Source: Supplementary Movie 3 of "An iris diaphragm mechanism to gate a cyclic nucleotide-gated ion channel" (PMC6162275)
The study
The authors use high-speed atomic force microscopy (HS-AFM) to image SthK, a prokaryotic homolog of CNG channels, in lipid membranes in buffer, and ask how the channels respond to the cyclic nucleotides cAMP (agonist) and cGMP (inhibits cAMP-induced activity).

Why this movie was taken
It follows one membrane patch through a ligand exchange. Purified SthK was reconstituted with E. coli lipids into small 2D-crystals and adsorbed on mica; the matching figure views the face with the intracellular cyclic nucleotide-binding domains. The fluid cell starts with 0.1 mM cAMP; cGMP is then added to 7 mM; later a pump exchanges the buffer to 3 mM cAMP and dilutes cGMP out. The exact exchange times are not marked in the frames shown. No label is used: the image is surface topography, with brighter presumably meaning higher (no colour scale given). Left: frames acquired at 1 frame/s. Right: the same, as a 3-s moving average. Each image is 140 x 165 nm. Printed clock 0 to 4294 s; the file has 253 frames, so not every acquired frame is included.

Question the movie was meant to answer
What happens to the surface and packing of the channels as the ligand is changed, if anything?

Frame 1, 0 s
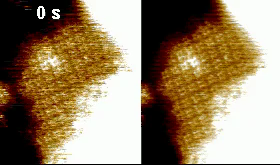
The patch is a crowded sheet of SthK channels held in E. coli lipids on mica, presumably with the cytoplasmic side facing the tip, as in the matching figure. From structural work, SthK is a tetramer around one pore, and each subunit hangs a cyclic nucleotide-binding domain (CNBD) beneath the membrane through a C-linker. In CNG channels, cAMP binding rearranges the CNBD, and the C-linker passes that movement to the pore gate. cGMP also binds SthK but activates it poorly, so excess cGMP should displace cAMP without supporting the active shape. The exchange therefore asks whether CNBD height, arrangement or packing follows the ligand, and whether any change reverses.

At the start, in 0.1 mM cAMP, most channels should be ligand-bound, though bound need not mean open. The sheet is continuous and of fairly even height, with a fine grain and hints of rows in the averaged panel that probably reflect packed channels; single tetramers and their four CNBDs are not resolved. One small cluster stands higher, perhaps raised channels or material on or under the membrane. Lower ground, probably mica, and much taller material border the patch. The streakiness at 1 frame/s could be scan noise or mobile domains.

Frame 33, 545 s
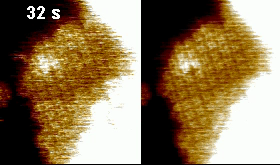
The channels are holding one crystalline arrangement over these 32 s. From about 5 to 16 s the sheet resolves into a regular, near-square lattice of raised blocks separated by dark gaps, with a cell of about 10.9 by 11.4 nm. Averaged over many cells, each block splits faintly into four lobes some 5.5 nm apart, so it is most likely one SthK tetramer with its four CNBDs facing the tip. This updates the first note: the rows are real packing. The lattice extends across the whole patch, so the channels are tightly held by their neighbours.

By 21 to 32 s single frames blur, but averaging still recovers the lattice over nearly the whole sheet, at about three quarters of its earlier contrast. The order is therefore intact, and changing tip contact or force is the simplest explanation; a cGMP response cannot be inferred without an exchange time. The patch outline and raised cluster persist, with no sign of disassembly. A second small raised spot, obvious at 16 s, is gone by 21 s, perhaps a briefly displaced channel or loosely bound material.

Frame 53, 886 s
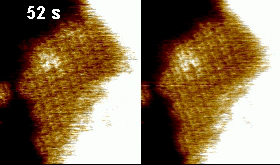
The channels are still packed in the same crystal, and nothing from 32 to 52 s looks like a lasting response to ligand. At 35 s the repeating units sharpen again, clearest in the middle of the patch. The averaged panel keeps rows of the same orientation through 49 s, while single frames are mostly too grainy to show them. Contrast that returns within seconds, with no change in packing, weakens the idea that the blur at 21 to 32 s was CNBDs becoming mobile; varying tip contact fits better. By 52 s the rows are faint again even in the average, which itself looks noisier, so this is not evidence of disorder.

The raised cluster keeps its place in the sheet while its outline flickers. That persistence argues against loosely attached debris; probably these channels sit over something trapped beneath the membrane, or carry firmly bound material. Neighbour contacts probably hold the sheet together, but without an exchange time this could be the cAMP state or an early moment after cGMP addition.

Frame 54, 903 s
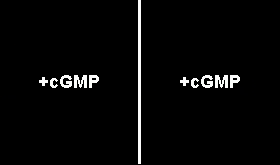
The channels now meet cGMP: the title card marks its addition, and since no surface is shown, there is no response to read yet. The card also settles the doubt in the last note: everything through the printed 52 s was the 0.1 mM cAMP baseline. The sharpening and blurring of the lattice therefore happened without any ligand change, so blur alone cannot count as a cGMP effect later.

At 7 mM, cGMP would outnumber cAMP about 70-fold, and if it binds SthK with broadly similar affinity it should take over most CNBDs. Binding and unbinding are probably quick compared with mixing in the fluid cell, so mixing may set the pace. If the CNBDs leave their cAMP shape, the tetramers should change in height or outline, and the crystal may have to adjust its spacing; tight packing could also resist this. A real response should last and be shared across many channels.

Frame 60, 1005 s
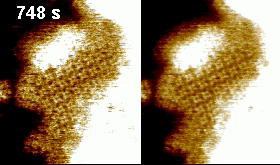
The channels have begun to change, but not all together. At printed 748 s, almost 700 s after the last imaged surface, a diagonal band through the middle still shows the baseline lattice of about 11 nm, with its four-lobed blocks. Outside that band the order has weakened: at the shoulder beyond the raised area, along the tail and in the lobe at the near margin, the rows have about a third to a half of the band's contrast. Band and flanks lie in the same scan, so poor tip contact cannot explain the difference. Before cGMP the lattice covered all of the patch then present.

The likeliest reading is that cGMP has replaced cAMP in many CNBDs, and channels in the flanks have left the cAMP arrangement while the band still holds it. Cryo-EM of SthK has activated CNBDs about 8 Å nearer the membrane and spread apart (PMC9663499), so resting channels should stand taller and closer-knit. The flanks do look somewhat higher than the band, but without a height scale this is only suggestive.

The margin has also gained the lobe and a spur, so the sheet has shifted or spread. A broad, elongated area, roughly 1,200 nm² at its tallest level, now stands where the small cluster was; lifted sheet or trapped material is as likely as channels that rose together.

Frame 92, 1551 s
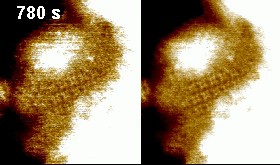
The channels are converting further over these 32 s, and the cAMP-like lattice is shrinking to the middle of its band. The core of the band keeps its near-square array, with unchanged spacing and four lobes per block, so neighbours there have not lost register. Around it the order drains away: rows along the tail are gone within about 6 s, those in the lobe fade to background by 780 s, and at the band's far end, beside the tall material, contrast falls by about half after 775 s. Single frames also soften just after 748 s, probably through tip contact, but that should affect core and flanks alike. The core holds its contrast after 754 s, so the loss at the edges is real.

In cGMP the two arrangements therefore coexist in one patch, with a boundary that retreats inward. Such a pattern suggests that a channel changes more easily beside neighbours that already have, while channels inside the ordered core hold each other in the cAMP form; patchy tension or adhesion to the mica could also do it.

The broad raised area stays in place while its outline fluctuates, with no steady growth or retreat, so it is not itself the moving front.

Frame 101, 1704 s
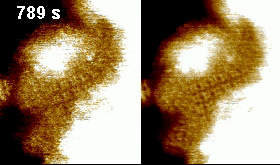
The channels stay in a mixed state over these 9 s: the core of the diagonal band keeps the near-square, four-lobed lattice, while the flanks and the band's far end remain smooth, close to background contrast. No further retreat is evident in so short a time. Single frames show the rows best around 785 to 787 s and lose them by 789 s, the same reversible blur seen in cAMP, but the averaged core hardly weakens. Individual CNBDs are probably releasing and rebinding ligand many times in this interval. That the core nevertheless keeps its form in 7 mM cGMP suggests that neighbours hold it there, and it need not be at equilibrium.

The broad raised area swells and shrinks between frames without a trend. Beside it, a small raised spot, no wider than about one lattice unit, fades and returns at the same place. That could be one channel's CNBDs moving between heights, but bound material pressed down by the tip would look the same, and its neighbours do not follow.

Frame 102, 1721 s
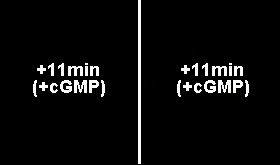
The channels are out of sight here: a title card reading "+11min (+cGMP)" replaces the surface, so no response can be read. It most likely marks a jump of about 11 minutes with cGMP still in the bath. A next printed time near 1450 s would fit a wait counted from 789 s; the card could instead count from the start of the last sequence or from the addition.

Either way, the wait tests a slow response. Nucleotide exchange in individual CNBDs should already have settled if mixing was complete, so further change would probably be limited by the crystal: tetramers inside the ordered core may have to wait for a neighbour at its edge to leave the cAMP arrangement before they can follow. The patch was last seen divided, with an ordered core between smoother flanks. If that division was a stable balance, the core should still be there. If the core was simply late, it should have gone, and the whole sheet should share one surface; growth of the raised area alone would not count.

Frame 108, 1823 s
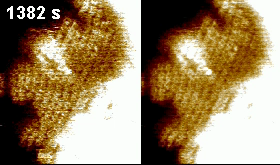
The channels have now left the cAMP arrangement across the whole sheet. At printed 1382 s the 11 nm near-square lattice is gone even from the former core, where its contrast has fallen to about a quarter of the 748 s value. In its place the average shows finer rows about 7.7 nm apart, at roughly 45° to the old ones, over the former core, the lobe and the shoulder beyond the raised area. Blur cannot do this, because the new texture is finer than the one lost and is clearly resolved. Its spacing matches the diagonal of the old lattice, so the tetramers probably keep their places while their CNBDs close the gaps that had set each four-lobed block apart. That is what the resting, cGMP-bound form should look like if its CNBDs stand taller and closer together, though their heights are not calibrated here.

The sheet stays continuous, so the conversion did not dissolve it. That the core followed during the wait argues that it was late rather than permanently locked.

The raised area persists but is smaller, with a thin spur, so it did not grow as the channels converted. The clock is 10.6 min after 748 s, so the card may count from the start of the last sequence, or from the addition.

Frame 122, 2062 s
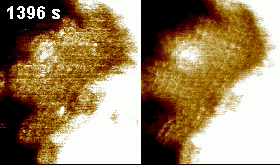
The channels keep the finer cGMP arrangement throughout this interval. From 1382 to 1389 s diagonal rows about 7.7 nm apart run through most of the sheet, and no region shows the old 11 nm blocks. These are therefore not the baseline rows: they lie about 45° from them and are closer together, so the crystal has persisted but its surface has been remodelled.

Then the patch is disturbed within seconds. From 1390 s the fine rows blur, at 1391 s the raised area swells, and by 1392 s it has lost more than half of its tall area, including its pointed end. By 1396 s only a small, modest rise is left. This drop goes beyond its earlier flicker and ends a feature that had lasted minutes. The neighbouring channels do not return to the 11 nm lattice as it falls, and the fine rows partly reappear at 1396 s, which favours lifted membrane or trapped material settling over a change in channel state.

The sheet margin beside the tall material shifts over the same seconds, suggesting a mechanical disturbance, perhaps altered tip force or the start of pumping. A first effect of cAMP cannot be excluded without an exchange time, but a return of the four-lobed blocks would be needed to show it.

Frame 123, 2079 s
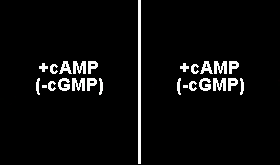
The channels are now being returned from cGMP to cAMP, but the card "+cAMP (-cGMP)" replaces the surface, so no response can be read. It directly follows the printed 1396 s frame, so the collapse of the raised area at 1391 to 1396 s belongs to the cGMP period. This makes the cAMP-driven change I left open unlikely, unless pumping had already begun, and favours a mechanical cause.

This exchange should differ from the first. Adding cGMP left the original cAMP in place as a minor competitor, whereas the pump must wash 7 mM cGMP out while 3 mM cAMP comes in. If the two nucleotides bind with broadly similar affinity, cAMP would take over most CNBDs only once cGMP falls below cAMP, roughly one to two fluid-cell volumes into a well-mixed wash. Washout, not binding, probably sets the pace.

A real reversal would bring back baseline unit height and spacing across many tetramers; return of the raised area alone would not count.

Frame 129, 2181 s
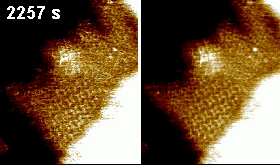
The channels in the middle of the patch are back in the cAMP arrangement. At printed 2257 s, 861 s after the last imaged surface, the near-square lattice of about 11.2 by 11.4 nm again fills the lower half of the sheet, where the single frame and the average show pinwheel-like blocks with four lobes. Its contrast is as strong as in cAMP at the start and about three times what any region showed at 1382 to 1389 s. The cell is close to the baseline size, so the change seen in cGMP has reversed here, as expected if cAMP has replaced cGMP in most of these CNBDs. Ageing or tip damage would not restore order.

The reversal is incomplete. Toward the far end of the patch, beside the raised cluster, the lattice is absent and a finer texture like that seen in cGMP remains. Both surfaces lie in the same scan, so this is a difference between channels rather than tip contact. The far channels may be lagging, or may have lost the register needed to rebuild the lattice. The exchange itself happened out of sight, so its order and speed are unknown.

A compact raised cluster, much closer to its baseline size, remains from the broad area. Since the collapse came before the cAMP card, this cannot be credited to cAMP.

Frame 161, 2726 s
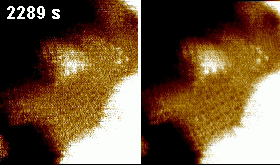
The channels keep the returned lattice through these 32 s, but its crisp relief at 2257 s does not last. Between 2261 and 2263 s the blocks blur everywhere at once, and from 2268 to 2284 s the averaged rows climb back in the same direction; at 2289 s mainly regular gaps remain in a smoother surface. The lattice of the lower half and the finer texture of the far end weaken and recover together, so lighter or unsteady tip contact is the best explanation rather than channels leaving the cAMP form. The reversal seen at 2257 s therefore stands, although its contrast at any one moment is a poor measure of how many channels have changed.

The far end does not gain the 11 nm lattice, so no front of returning channels is seen spreading into it.

The sheet margin does change lastingly: from 2262 s its tapered projection fills out into a blunt lobe that stays. Loose edge membrane, held by fewer neighbours, probably shifted or lifted, though this coincides with the blur and altered tip tracking could contribute. The raised cluster broadens by 2262 s and then only flickers. Near the tall material, a single raised spot gives way to a small group that persists, perhaps a few channels standing higher or bound material.

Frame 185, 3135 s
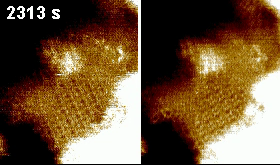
The channels of the lower half hold the cAMP-type lattice through these 24 s, and the boundary with the far end does not move. Rows of blocks and gaps strengthen in the average from 2293 s, soften, and by 2313 s are visible even in the single frame, with the same spacing and register. The far end still shows no secure 11 nm lattice, only faint fine texture, which again sharpens and softens with the rest. These swings therefore fit varying tip contact better than CNBDs changing shape, and the patch remains divided into channels that have returned and channels that have not.

The clearer change is at the border with the tall material. Low spots flicker there from 2293 s, then from 2305 to 2313 s a notch of lower surface opens beside the crystal. The tall material is probably loosely held membrane or aggregate, pushed aside or settling under the tip. No secure lattice shows in the notch, so crystal growth cannot be claimed.

The raised cluster swells at 2309 s and shrinks by 2313 s, and the small raised group persists; neither is accompanied by any spread of the lattice.

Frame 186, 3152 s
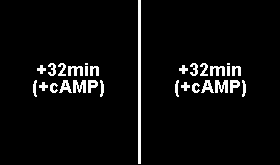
The channels are out of sight again: the card "+32min (+cAMP)" replaces the surface, so no response can be read. It presumably marks a long wait with cAMP in the bath. If it counts from printed 2313 s, the sheet should return near 4230 s, which fits a clock ending at 4294 s with roughly a minute of movie left. The earlier card may have counted differently, so this remains a prediction.

The wait matters because remaining cGMP should wash out if pumping continues, or at least stay outcompeted if cAMP is already in excess. In liposome flux assays, half-maximal activation of SthK needs about 0.1 mM cAMP after seconds and about 0.06 mM after long exposure, the shift coming from slow proline isomerization in the CNBD (PMC7744796). The first 0.1 mM was therefore not far above half-activating, whereas 3 mM should be well above it. Any remaining delay would then lie in the channel's own slow steps or in the crystal, where tetramers may have to adjust together. A slow reversal would appear as the 11 nm lattice spreading into the far end; loss of order in the middle would suggest ageing or tip damage.

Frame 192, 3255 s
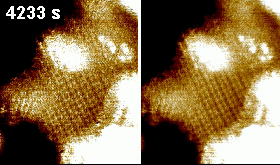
The channels in the middle of the patch still hold the cAMP-type lattice after another 32 minutes in cAMP, so the return seen at 2257 s has lasted. The printed 4233 s confirms the predicted jump from 2313 s. Diagonal rows about 11 nm apart cross the middle in the average, and repeating units are visible in the single frame. The cell remains close to baseline size, but the look is not identical: the blocks now run together into long stripes, nearly at right angles to the rows that stood out at 748 s. A near-square lattice contains both sets, so this need not be a new packing; a changed tip could favour one set, as could CNBDs leaning together along one axis.

The long wait has not completed the reversal. Toward the far end, and in the blunt marginal lobe, the lattice is weak or absent, and both stand somewhat higher than the ordered middle. They may be channels still in the other form, channels that lost register, or lifted membrane.

The raised cluster is now a broad oval, and the small group beside it has become two elongated clumps. Because the cluster was also large in cGMP, its size does not report ligand state.

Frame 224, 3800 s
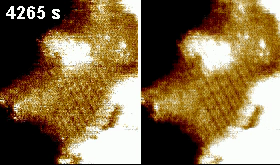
The channels of the middle hold the cAMP-type lattice through these 32 s, while loosely held parts of the patch rearrange around it. The averaged panel shows the diagonal rows throughout, resolving into near-square units by 4254 to 4260 s, and their contrast and spacing stay level. The lattice does not spread into the far end or the lobe, so the slow reversal appears to have stopped rather than to be still under way.

In the lobe, raised spots appear by about 4240 s. The inner one gains a low spot beside it at 4249 s, is nearly lost at 4250 s, returns as streaks at 4254 s and is gone by 4260 s. Streaks and this blinking suggest something moving during the scan, probably loose protein or membrane dragged by the tip, and nearby rows stay in register.

Between 4233 and 4238 s, a low slot opens in the tall material and then persists, and the raised cluster loses one flank. The two clumps beside it shrink to faint spots by 4265 s, so my suggestion that channels or membrane had risen there does not describe a stable state.

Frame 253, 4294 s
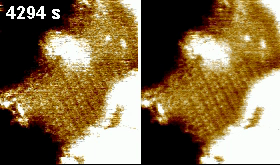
The channels of the middle end the movie in the lattice they had in cAMP at the start: 11 nm rows run through the averaged sheet for all 29 s, near-square units stand out from 4270 to 4280 s, and spacing and contrast do not drift. The far end and the lobe remain outside the lattice, so the return from cGMP is lasting but partial.

Other change is confined to weakly held places. Material on the lobe's rim comes and goes until about 4288 s, then from 4289 s to the end the rim carries ragged, tall material, probably edge membrane curling up or loose protein caught there. A raised spot about one lattice unit wide sits in the lobe from about 4269 to 4288 s, then is lost as single frames turn streakier; one channel's CNBDs or bound material could explain it. The two spots near the raised cluster keep their places.

Across the exchange, neighbour contacts kept the sheet together while the surface did respond to ligand: separated four-lobed blocks in cAMP, a finer, closed texture after minutes in cGMP, and the blocks again over much of the sheet after cAMP returned. Whether this is the full step between active and resting CNBDs needs calibrated heights.

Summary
SthK tetramers sit in a lipid sheet, with CNBDs presumably facing the tip. In 0.1 mM cAMP (printed 0 to 52 s) the whole patch is a near-square lattice of about 11 nm, and each block averages to four lobes, most likely the CNBDs. At 748 s, after cGMP addition, that lattice survives only in a central band; by 789 s it has shrunk to the band's core while the flanks go smooth. At 1382 to 1389 s it is gone everywhere, replaced by finer rows about 7.7 nm apart and 45° from the old ones. After the switch to 3 mM cAMP, the 11 nm lattice is back in the lower half at 2257 s and remains in the middle to 4294 s; the far end never clearly regains it. A raised area and loose margins rearrange throughout. The exchanges themselves fall in unseen gaps.

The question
Yes: the surface changes with ligand, and the change reverses in much of the patch. It is not tip blur. Both surfaces appear in the same scans (748 to 789 s and 2257 s), the cGMP texture is finer than the lattice it replaces, and the lattice returns with nearly the same cell (10.9 by 11.4 nm at 5 to 16 s, 11.2 by 11.4 nm at 2257 s). The sheet does not dissolve, so the likeliest event is CNBDs changing shape in channels that largely keep their places. In two other SthK crystals of the study (Supplementary Movies 1 and 2), adding cGMP also replaces the lattice with a finer, smoother surface, and in the first the sheet grows brighter, presumably higher. This fits structures in which activated CNBDs lie about 8 Å nearer the membrane and spread apart (PMC9663499), and cGMP as an extremely poor partial agonist (PMC6093708). CNBD height itself is not calibrated here.

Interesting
First, the ordered band at 748 to 789 s loses its edges while its core holds, and the return is also regional. Channels may therefore change more easily beside changed neighbours; confidence is moderate, because patchy adhesion or tension could do the same. Continuous imaging through the exchange, with lattice contrast mapped channel by channel, would test it.

Second, the most visible rows at 4233 to 4294 s run roughly at right angles to those at 748 s. Both sets belong to one lattice, so tip shape could pick one, or returned CNBDs could differ along one axis; confidence is low. Rotated scans would help.

Third, the raised area is broad in cGMP, collapses at 1392 to 1396 s before the cAMP card, and is broad again by 4233 s in cAMP, so it does not track ligand. It is probably lifted membrane or trapped material; confidence is moderate. Force curves and a constant-ligand control would help.

Fourth, small spots about one lattice unit wide change height without their neighbours following (785 to 789 s). They might be single channels, as in MloK1, where channels switch between heights and do so more as cAMP is lost (PMC5034309); confidence is low.

